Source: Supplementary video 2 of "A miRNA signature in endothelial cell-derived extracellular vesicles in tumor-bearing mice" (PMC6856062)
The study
The authors use mice in which tamoxifen-induced Cdh5-CreERT2 switches on the green fluorescent protein ZSGreen in endothelial cells. They ask whether this label can be used to identify and study extracellular vesicles (EVs, membrane-bound particles of about 30-1000 nm) of endothelial origin, in mice with or without orthotopic E0771 mammary tumours.

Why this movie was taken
It belongs to the nanoparticle tracking measurements of plasma EVs. Platelet-free plasma was spun at 100,000 g, and the pelleted material was resuspended, diluted in water and recorded on a ZetaView instrument. By its caption this is the ZSGreen recording, so it should be the fluorescence mode (488 nm laser and filter); the companion video 1 is of total plasma EVs. No cells or tissue are filmed: bright spots on the dark field are light from particles suspended in liquid. It is a single panel, with no printed label, clock or scale bar. Frame interval, pixel size and whether the mouse was control or tumour-bearing are not stated. Many frames are duplicates.

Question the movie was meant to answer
Are particles detectable in the ZSGreen channel in this plasma sample, and what are their number, brightness and motion?

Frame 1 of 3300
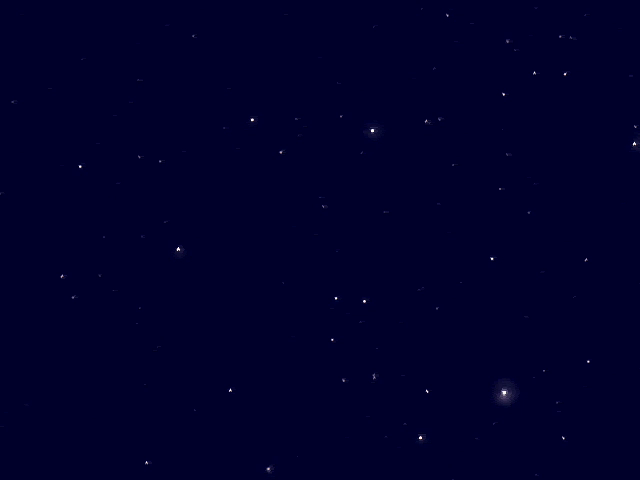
Endothelial cells line every blood vessel and release EVs into plasma, either by budding from the plasma membrane or by fusing multivesicular endosomes with it. In these mice, tamoxifen-activated Cre switches on ZSGreen in endothelial cells, so vesicles they shed should carry some of the protein as cargo and keep that mark of origin in the circulation. The recording asks whether such vesicles are bright enough to detect singly, how many there are, and how they move. Freed from cells and flow, particles this small are jostled by water molecules, and smaller ones diffuse faster, which is how tracking estimates size.

At the start, the sample is a dilute, well-dispersed suspension: several dozen particles lie apart, with no large clumps. Their signal varies widely, from a few intense particles, two with clear halos, to many barely above background. That spread probably combines differences in ZSGreen load, particle size and depth in the light sheet, so brightness alone does not give diameter. If this is the fluorescence channel, as the caption implies, the spots fit ZSGreen-bearing EVs, but leaked scatter, autofluorescent lipoproteins or protein aggregates in the pellet could look alike. One frame cannot yet show diffusion or drift.

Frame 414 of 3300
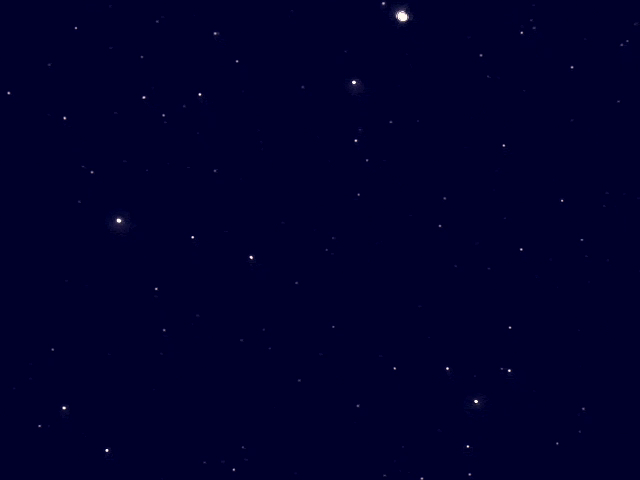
The suspended particles are being carried along together by bulk movement of the liquid, with individual diffusion adding only a small difference. From the start, bright particles and many faint ones shift by similar amounts in the same direction, and neighbours largely keep their arrangement. This drift is probably residual convection or electro-osmotic flow, so tracking must subtract it before the leftover random steps can report size.

Later the whole arrangement is replaced between one recorded image and the next, and a similarly dilute set drifts the same way, about 40% faster. The instrument probably moved to another position in the cell, so this is fresh sampling, not loss or release of vesicles. One new particle is much brighter and larger-looking than the rest, and its outline and light keep changing; it may be a cluster of EVs or a protein aggregate.

Some early particles flash. The strongest one flickers two- to threefold between successive images while dimming overall, and a blurred patch flares into a saturated spot before fading. Most neighbours stay steady, so the laser is not flickering. The slow dimming could be depth, but the rapid flicker fits irregular bodies turning in the light. None of this proves that the signal is ZSGreen.

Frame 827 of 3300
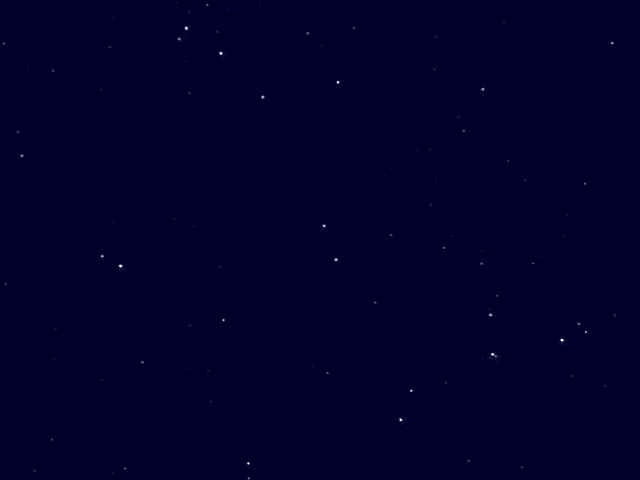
The same bulk flow still carries the particles, and it now separates brightness changes in individual particles from turnover of the sample. Several particles from the previous set can be followed along the shared drift path, keeping roughly their arrangement while small differences between neighbours hint at Brownian steps. The very bright particle was already near the downstream edge and most likely left with the flow. Partway through, the pattern is wholly replaced in a single recorded step, probably another move to a new measuring position, after which the new set drifts in the same direction, somewhat faster, to the end.

Brightness is unstable in a few bodies. Before the change, an irregular newcomer with side plumes flares, shrinks and flares again. In the second set, at least three particles swing roughly tenfold or more, repeatedly and out of step, from a small point to a halo and back. ZSGreen cargo could not load and empty this way, bleaching cannot explain brightening, and steady neighbours rule out the laser. Irregular bodies turning and scattering light differently are likelier, with depth contributing. The sparser, fainter final field partly reflects bright particles drifting out, not vesicle loss.

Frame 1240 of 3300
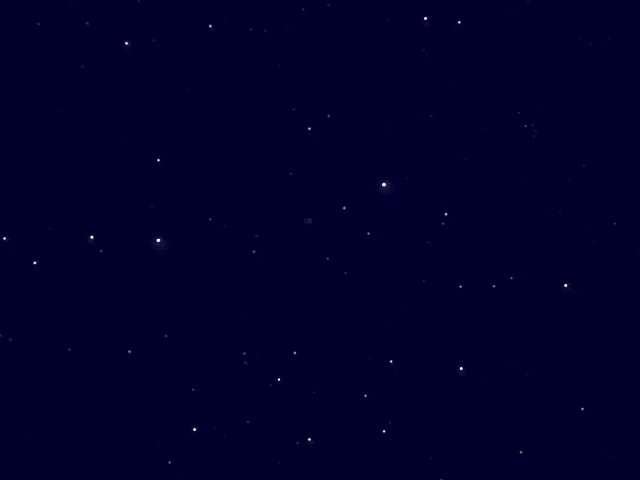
The suspended particles are still carried mainly by liquid drift, and the plasma EV sample shows no progressive clumping or depletion. The earlier set can be followed briefly before a new one replaces it in a single step. That second set then keeps a recognisable arrangement for most of the interval, drifting faster than any set so far, with bright and faint particles covering similar distances and neighbours shifting only slightly against one another, as Brownian motion would produce. By the end the arrangement has been replaced again, probably by another change of measuring position, with a similarly dilute population.

Two particles come so close that their light nearly merges, but they are not persistently joined, so they probably passed at slightly different depths rather than aggregated. One particle gains and loses its halo several times as it drifts. Another enters from upstream already intense, then pulses about fourfold between a small bright core and a broad halo. Its smaller neighbours do not pulse with it, so rotation of an irregular body is likelier than slow movement through the light sheet or changing cargo. It could be a large EV, a cluster or an aggregate; shared drift cannot distinguish these.

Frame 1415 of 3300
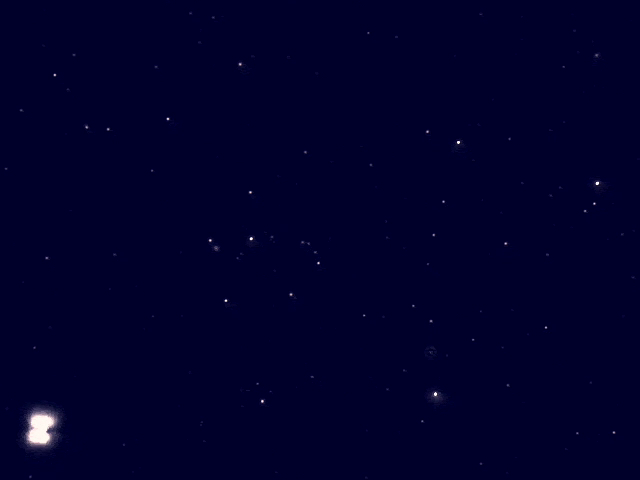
The suspension keeps streaming steadily, and it now delivers a rare, very bright particle. The same set of particles can be followed throughout, sliding in one shared direction across well over half the field. Flow alone could therefore renew the view over a few hundred frames, whereas the earlier replacements were complete within one recorded step, as a change of measuring position would be.

The newcomer entered from upstream, so it did not form here by vesicles clumping. It saturates the detector, and its pattern changes at each recorded step as it comes in, from stacked lobes to a narrow dumbbell to a broad mass and back to two lobes. It drifts about as far as its tiny neighbours, as carriage by the liquid predicts. It is probably a cluster of EVs, a protein aggregate or residual platelet debris. Bloom and defocus inflate its outline, so its true size, or whether it carries ZSGreen, cannot be read.

One tracked particle brightens gradually, gains a halo, then fades, and another appears as a faint ring; changes this slow and smooth favour depth over changing cargo. A close pair varies in spacing, fitting independent diffusion rather than attachment.

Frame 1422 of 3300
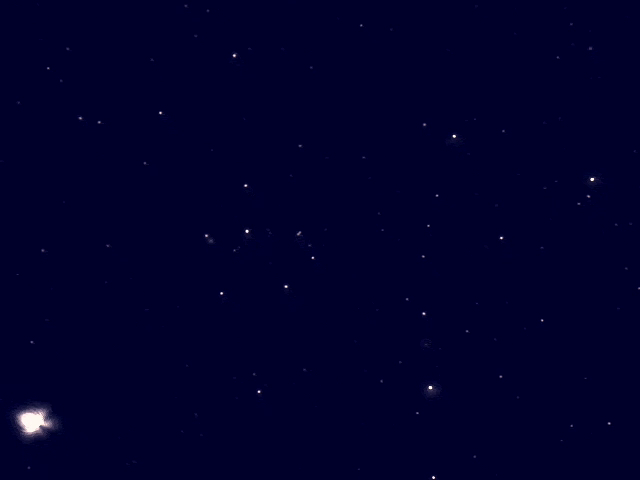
The outsized particle is probably tumbling as the liquid carries it, which would mean it is irregular rather than a smooth, round vesicle. Within seven frames its two saturated lobes give way to one broad core with a weaker side lobe, while it shifts about as far as its small neighbours, in the same direction. Neither lobe is seen separating and leaving, so a cluster breaking apart is less likely than a change of orientation or depth. Such a strong dependence on pose is easier to explain by scattered laser light than by ZSGreen emission, which should vary less as a particle turns, but saturation hides the detail and defocus could also reshape it.

Around it, the dilute population keeps its arrangement. Two close pairs draw nearer, one nearly merging in projection; these small relative shifts fit Brownian motion superimposed on drift and do not show binding. Another bright particle has entered from upstream, so flow continues to renew the sample.

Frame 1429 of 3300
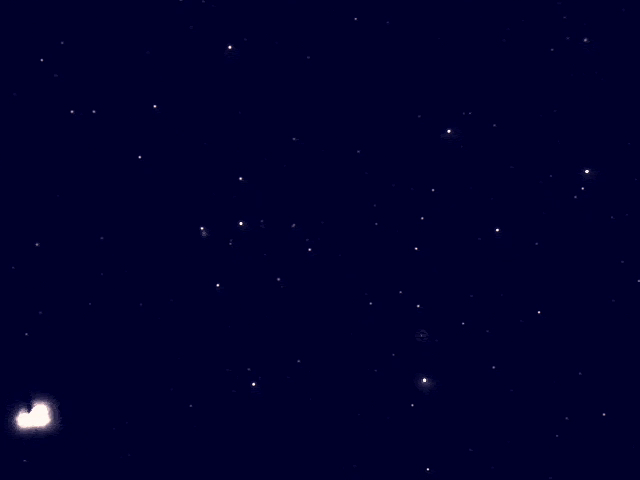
The outsized particle regains a two-lobed outline, which strengthens the case for an irregular body turning in the liquid and weakens the case for a cluster breaking apart. The weak side lobe has become a broad saturated one, joined to its neighbour below a dark notch, and no fragment is seen leaving. Micrometre-sized particles in water typically reorient by Brownian rotation within seconds, so tumbling is plausible, though the frame interval is unknown and defocus or a changing scattering pattern could contribute. Saturation still prevents any reading of its size or ZSGreen content.

The small particles keep drifting together, with random steps now visible on top: one neighbouring pair upstream of the exit side widens and rotates slightly, so its members are not attached. One formerly bright particle dims sharply, another brightens, and the faint ring becomes clearer, while most others hold steady. Such selective changes again point to individual movements in depth rather than bleaching or cargo loss.

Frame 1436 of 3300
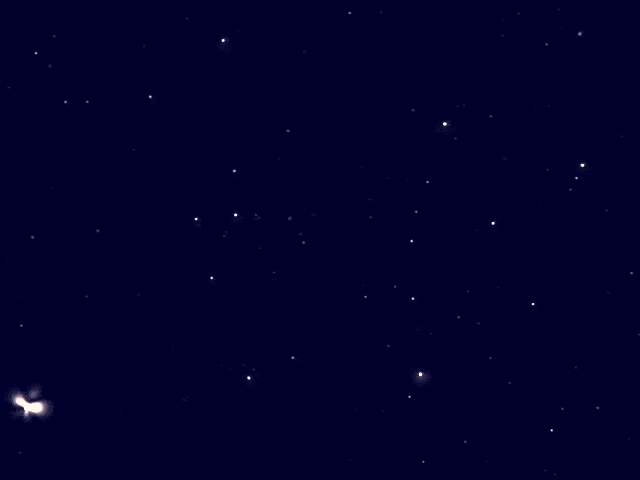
The outsized particle now sends far less light to the detector, which fits an irregular body that is still turning and scattering laser light differently with each pose. Its broad, saturated lobes shrink within seven frames to a narrow dumbbell with faint plumes off its sides, while most small particles hold their brightness, so the illumination has not dropped. Total ZSGreen emission should change little with orientation, so a fall this large favours scatter, unless the particle is also leaving the light sheet. The plumes could be interference or out-of-focus parts. No fragment separates, and because the lobes may be optical, they should not be read as joined vesicles. If scatter passes the filter here, some small spots could be scatter too.

The rest keep drifting together. One close pair narrows while another keeps its spacing, as independent Brownian steps allow. The ring nearly vanishes, two particles near the lower edge dim and one brightens, again suggesting changes in depth.

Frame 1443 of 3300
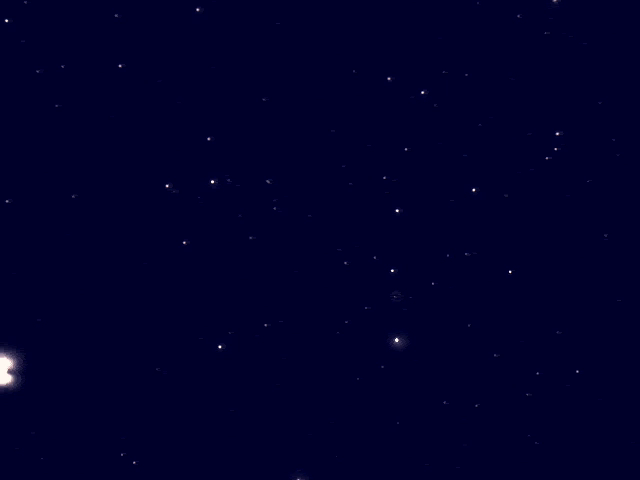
The outsized particle flares back to full saturation as the liquid carries it out of view. The narrow dumbbell is replaced by two broad, saturated lobes, now cut off by the downstream edge. This weakens last note's alternative that it was leaving the light sheet, and fits an irregular body scattering differently as it turns. The whole set moves four to five times its usual step in an unchanged direction, so recording time was probably skipped here rather than the flow surging. The rotation is therefore undersampled and the path between poses is unknown. Its light still cannot be assigned to ZSGreen.

The small particles shift with it by similar distances, and some enter at the upstream edge, so flow keeps renewing the sample. A close pair and a wider one rotate and change spacing slightly, as independently diffusing particles do. The faint ring returns and two bright particles lose their halos, while others brighten or dim individually. Bleaching would not produce this mixture, so changing depth or scatter remains likelier than changing cargo.

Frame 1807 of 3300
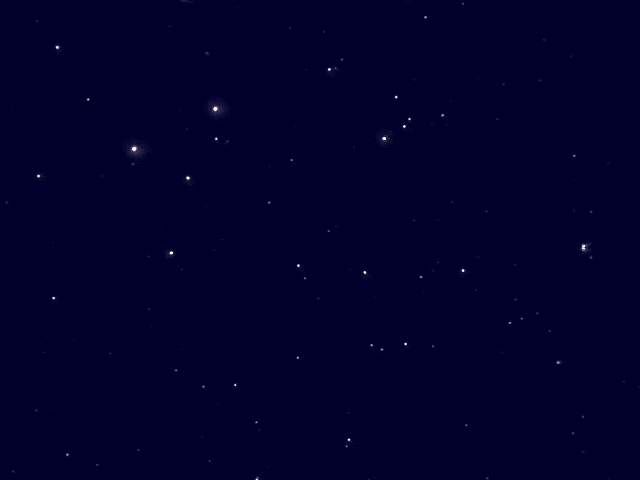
The liquid carries one set of particles steadily through most of this interval, but that set is bracketed by two abrupt replacements, so the instrument probably did sample new positions. Each replacement is complete within one recorded step, whereas drift would need hundreds of frames to exchange the field. Between the breaks, bright and faint particles share one diagonal drift, slower than in the previous set and turned by about ten degrees, slowing only about 5% along the way. The flow therefore probably depends on where in the cell it is measured. ZetaView runs commonly scan 11 positions (PMC11080698), and equal blocks in this recording fit these breaks.

Within the tracked set, three neighbouring particles reach different spacings while travelling together, as independent Brownian steps would produce. The outsized particle left downstream before the first break. Its absence from one new position says little about how rare such bodies are. The newest set is similarly dilute, with several intense particles, two haloed, and one split into two stacked spots: a close pair or an irregular scatterer. Turnover reflects sampling, not vesicle loss, and ZSGreen origin remains unproven.

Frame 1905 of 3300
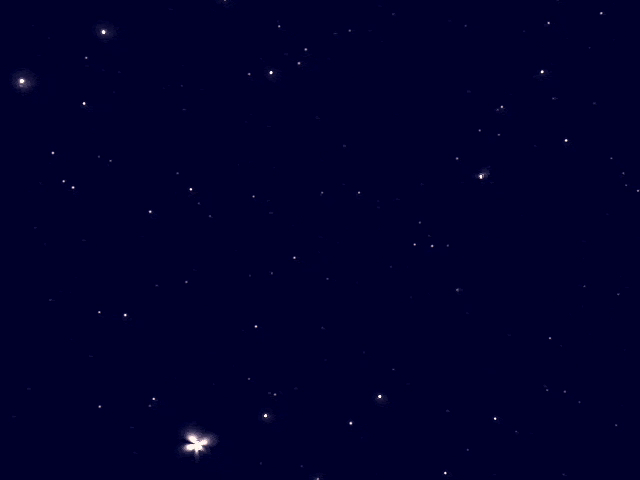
The liquid keeps carrying a single set of particles, and it now brings in a second intense, outsized particle from upstream. It is probably a different object, because the first one left downstream at another measuring position, although this movie cannot exclude a return. This preparation therefore probably contains some large EV clusters, protein aggregates or platelet debris. Its glow reaches the field before the body, so it did not form in view. It drifts much like its small neighbours, while a broad, saturated four-lobed pattern narrows into lobes split by dark notches. Turning, defocus or interference in scattered light could all do this, so the lobes should not be counted as vesicles.

Among the small particles, the two haloed ones stay bright, while a loose trio changes spacing and a close pair rotates and fades, as independent Brownian steps, including steps in depth, would allow. Another particle brightens as it travels. Simple bleaching cannot explain this mixture, and ZSGreen origin remains unproven.

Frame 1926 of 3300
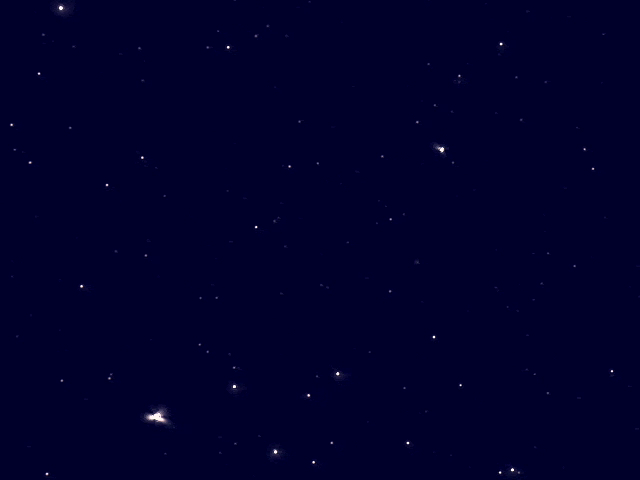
The second outsized particle keeps changing its pattern while staying one body, so it is probably an irregular aggregate turning in the liquid. Its four lobes merge into a broad double mass, open into a cross and then a many-rayed star, and shrink to a narrow, dimmer wedge. No fragment leaves, and neighbours hold their brightness. Changing numbers of lobes fit a scattering pattern that shifts with pose better than EVs joining or separating, though defocus may contribute. ZSGreen content remains unreadable.

A smaller bright particle on the upstream side behaves similarly, brightening as its side lobe moves from one flank to the other. Asymmetric bodies are therefore not confined to the outsized class.

Everything drifts together, with one abrupt shared step that is probably skipped recording time rather than a surge. Two bright neighbours of the large body draw closer, and another particle dims sharply, consistent with Brownian motion in the plane and in depth. One haloed particle leaves downstream while others enter.

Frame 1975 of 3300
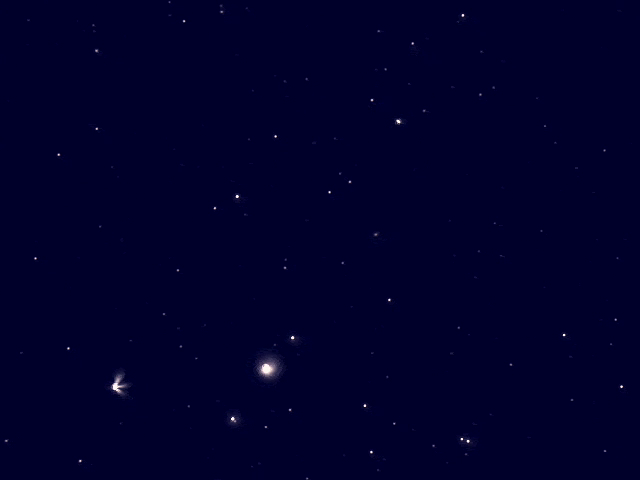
Repeated flashing is now striking in several bodies, which probably reflects asymmetric particles rotating and scattering the laser differently with pose. One bright particle between the outsized body and its upstream neighbour nearly fades, flares into a broad saturated halo, returns to a modest spot, then flares twice more, each time changing severalfold within one recorded step. The blurred smudge farther upstream flashes once, fades and partly recovers, and the smaller asymmetric particle dims before brightening. Neighbours stay comparatively steady, so the laser is not flickering. ZSGreen cargo could not plausibly load and empty this way, and repeated excursions in depth would have to be large and fast.

The outsized body keeps changing lobes, ending as a three-rayed fan, without shedding a visible fragment. Everything still drifts together, and the flashing particle shifts about as far as its neighbours. If these flashes are scatter passing the filter, brightness cannot measure ZSGreen load, and a threshold-based count could gain or lose particles that never left.

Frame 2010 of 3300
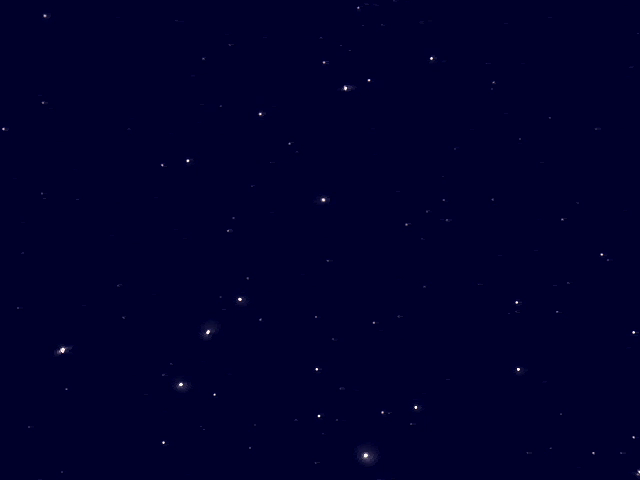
The body I called outsized has lost most of its apparent size, so that label described scattered light better than physical dimensions. Its three-rayed fan collapses to a compact wedge and stays small, flickering between a point and a short side lobe, as it drifts beside the same neighbours. No fragment is seen leaving, but the collapse coincides with an abrupt shared step, probably skipped recording time, so how it happened is unseen. A new pose or movement toward the edge of the light sheet could both explain it, and its compact outline argues against simple defocus.

The flashing continues in several bodies. The saturated particle shrinks to a point, regains an off-centre halo and weakens again, the former smudge becomes a bright point that fluctuates, and the small asymmetric particle dims before recovering. A neighbour stays steady, ruling out laser flicker and fitting rotating irregular bodies. One close pair widens before a member fades, so the two were probably never attached. Flow brings in another haloed particle. ZSGreen content remains unreadable.

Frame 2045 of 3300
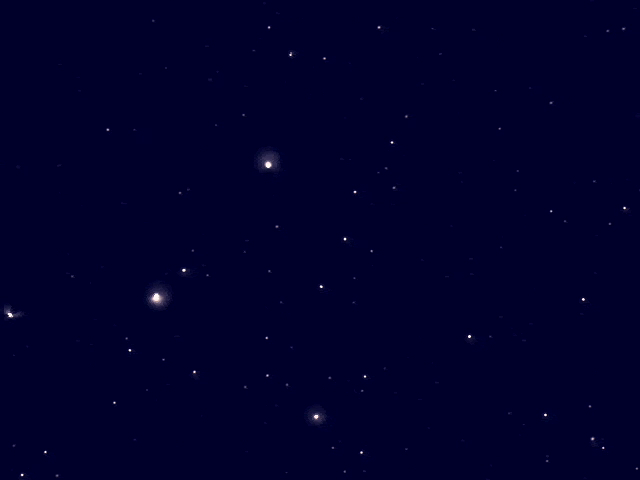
The brightness ranking of these particles has now reversed, so peak light is a poor guide to which one is largest. The flashing particle swells and shrinks at least twice, then ends as the most intense object in view, outshining the once-outsized body, which reaches the downstream edge still small and lopsided. The former smudge wavers and then builds a broad halo. The close neighbour of the flashing particle barely changes, so this is not the laser; irregular bodies rotating in the light sheet remain the likelier cause. The flashes may be undersampled, so they give no rotation rate.

A particle near the flasher loses its halo, almost vanishes and partly recovers. A lobed newcomer from upstream blurs, then probably becomes a compact spot. A loose pair widens and closes again before one member dims, as independent diffusion allows. Drift continues, with another abrupt shared step, probably skipped recording time. None of this identifies ZSGreen.

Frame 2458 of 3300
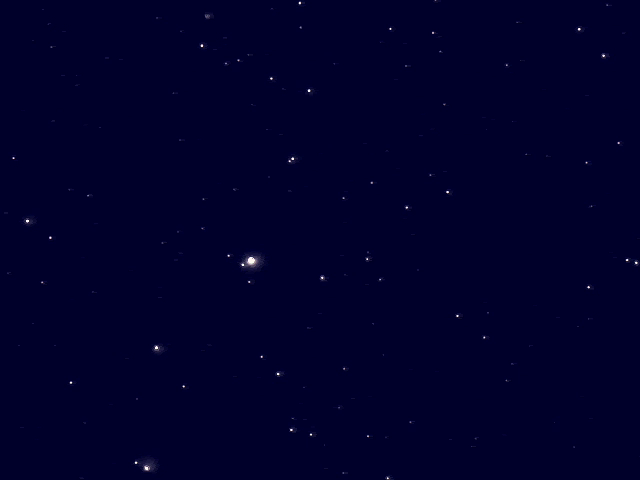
The suspension appears to be sampled at two new positions, with drift running steadily between them. The main flashing body flares again before it vanishes together with all its neighbours in a single step. A replacement set can then be followed along a similar diagonal path, slower and turned a little further, for most of the interval, before it too is replaced by unrelated particles. These breaks fit equal blocks of recording, supporting an 11-position scan over vesicle loss.

The middle set holds similar numbers of particles and also contains unstable ones. One saturated, haloed body shrinks to a point, flares back within one recorded step and collapses again, while a companion set of bodies brightens and dims more slowly. Flashing is therefore not a feature of a single position; irregular scatterers are probably spread through the preparation. One close pair narrows, rotates and reopens while drifting, as independent Brownian steps would produce.

The newest set includes one intense, haloed particle with small spots nearby and a separate tight pair. So short a view cannot distinguish attachment from overlap in projection, or ZSGreen from scatter.

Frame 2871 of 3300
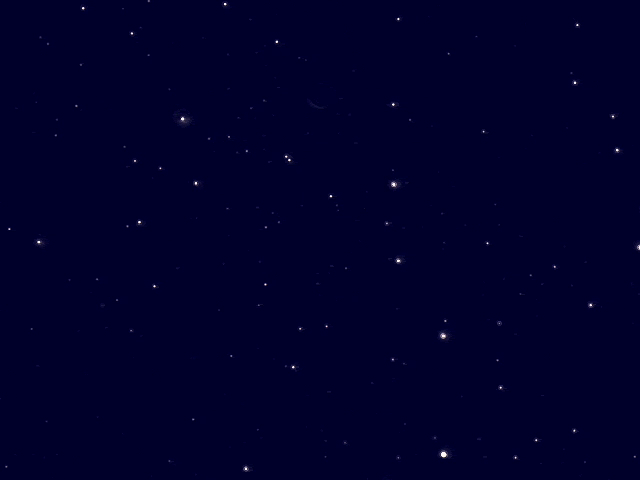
Diffusion now answers the question left by the last frame: the small spots beside the intense particle were probably overlapping in projection rather than attached. As the liquid carries that particle toward the downstream edge, one companion moves gradually away and the closest is soon lost. The tight pair opens as well, then one member fades. A vesicle complex should have kept its spacing.

The intense particle stays saturated throughout its passage, varying a few fold without collapsing, so it is probably rounder than the flashing bodies, though ZSGreen content remains unproven. Others behave differently. One upstream particle flashes to a saturated halo and back, and a faint spot downstream flares within one recorded step until it rivals the intense particle, then pulses. A blurred, elongated body drifts nearby and fades out, through depth or pose.

All of these are then replaced at once, at the boundary expected of an 11-position scan. The new set moves at a shallower angle and about 20% slower than the last, but steadily, so the flow appears to differ between positions. In it, two initially separate particles draw almost together, so a single frame could miscount such encounters as aggregates. The sample remains dilute.

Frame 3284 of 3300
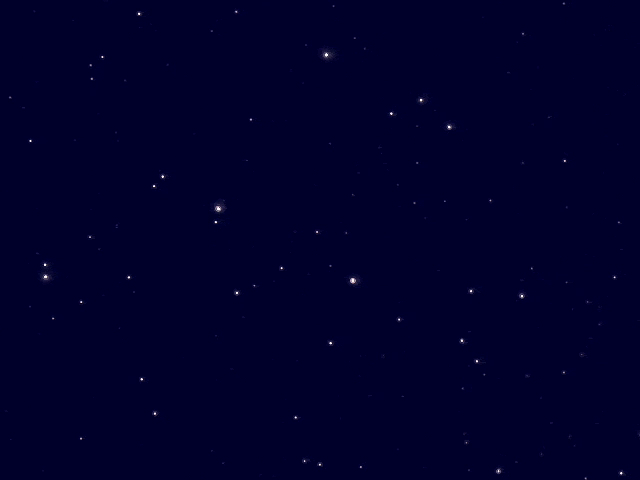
The suspension reaches what is probably its eleventh and last measuring position, with no progressive clumping. The previous set drifts on, and the pair that had nearly touched opens again, so it was a passing encounter. In that set one body flashes repeatedly between a small point and a saturated halo, while another bright body stays steady and fades slowly. An unrelated set then replaces it at the final boundary predicted by equal blocks, and drifts steadily at a slower pace. Once that drift is removed, the particles' spread grows in proportion to elapsed time, as free diffusion requires.

Three bright bodies in this last set fluctuate separately. One shrinks to a small point and regains its halo many times, one pulses severalfold and flares again after fading, and the third pulses while staying bright before it dims away. Irregular, rotating scatterers are therefore probably spread through the preparation, although excursions in depth remain possible. A faint companion swings around one of these bodies and draws closer, as independent diffusion allows.

The sample thus contains dozens of detectable particles per field, but their brightness is unstable. Assigning them to endothelial ZSGreen would need plasma from mice lacking the reporter as a control.

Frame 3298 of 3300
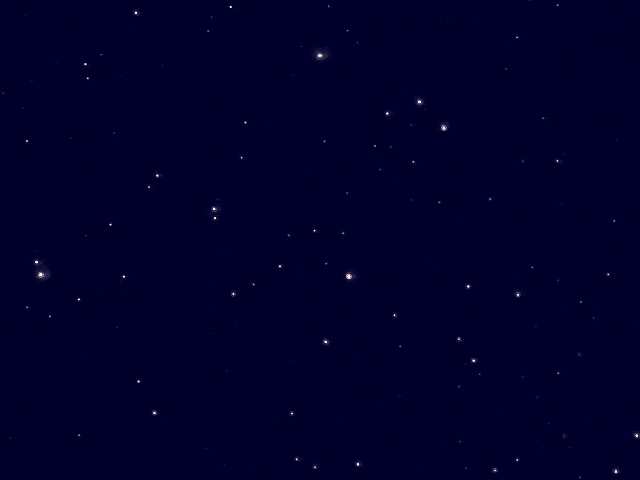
The last particles drift slowly enough for their individual Brownian steps to stand out. Over only two recorded steps the liquid shifts the set slightly in one direction, and particles scatter about that shared movement by roughly two-thirds of its size. After drift is subtracted, this residual scatter is what tracking converts into hydrodynamic diameter, though two steps are too few to size any particle here.

One bright body loses most of its halo as its companion moves closer, while the companion of another swings sideways at nearly constant spacing. Neither shows attachment. Other particles brighten or gain halos as neighbours fade, so bleaching or laser flicker cannot explain the changes; depth or pose probably can.

The movie ends with a well-dispersed population, its particles detectable but unstable in brightness. It shows motion suitable for tracking, but cannot establish a true EV count, ZSGreen load or endothelial origin.

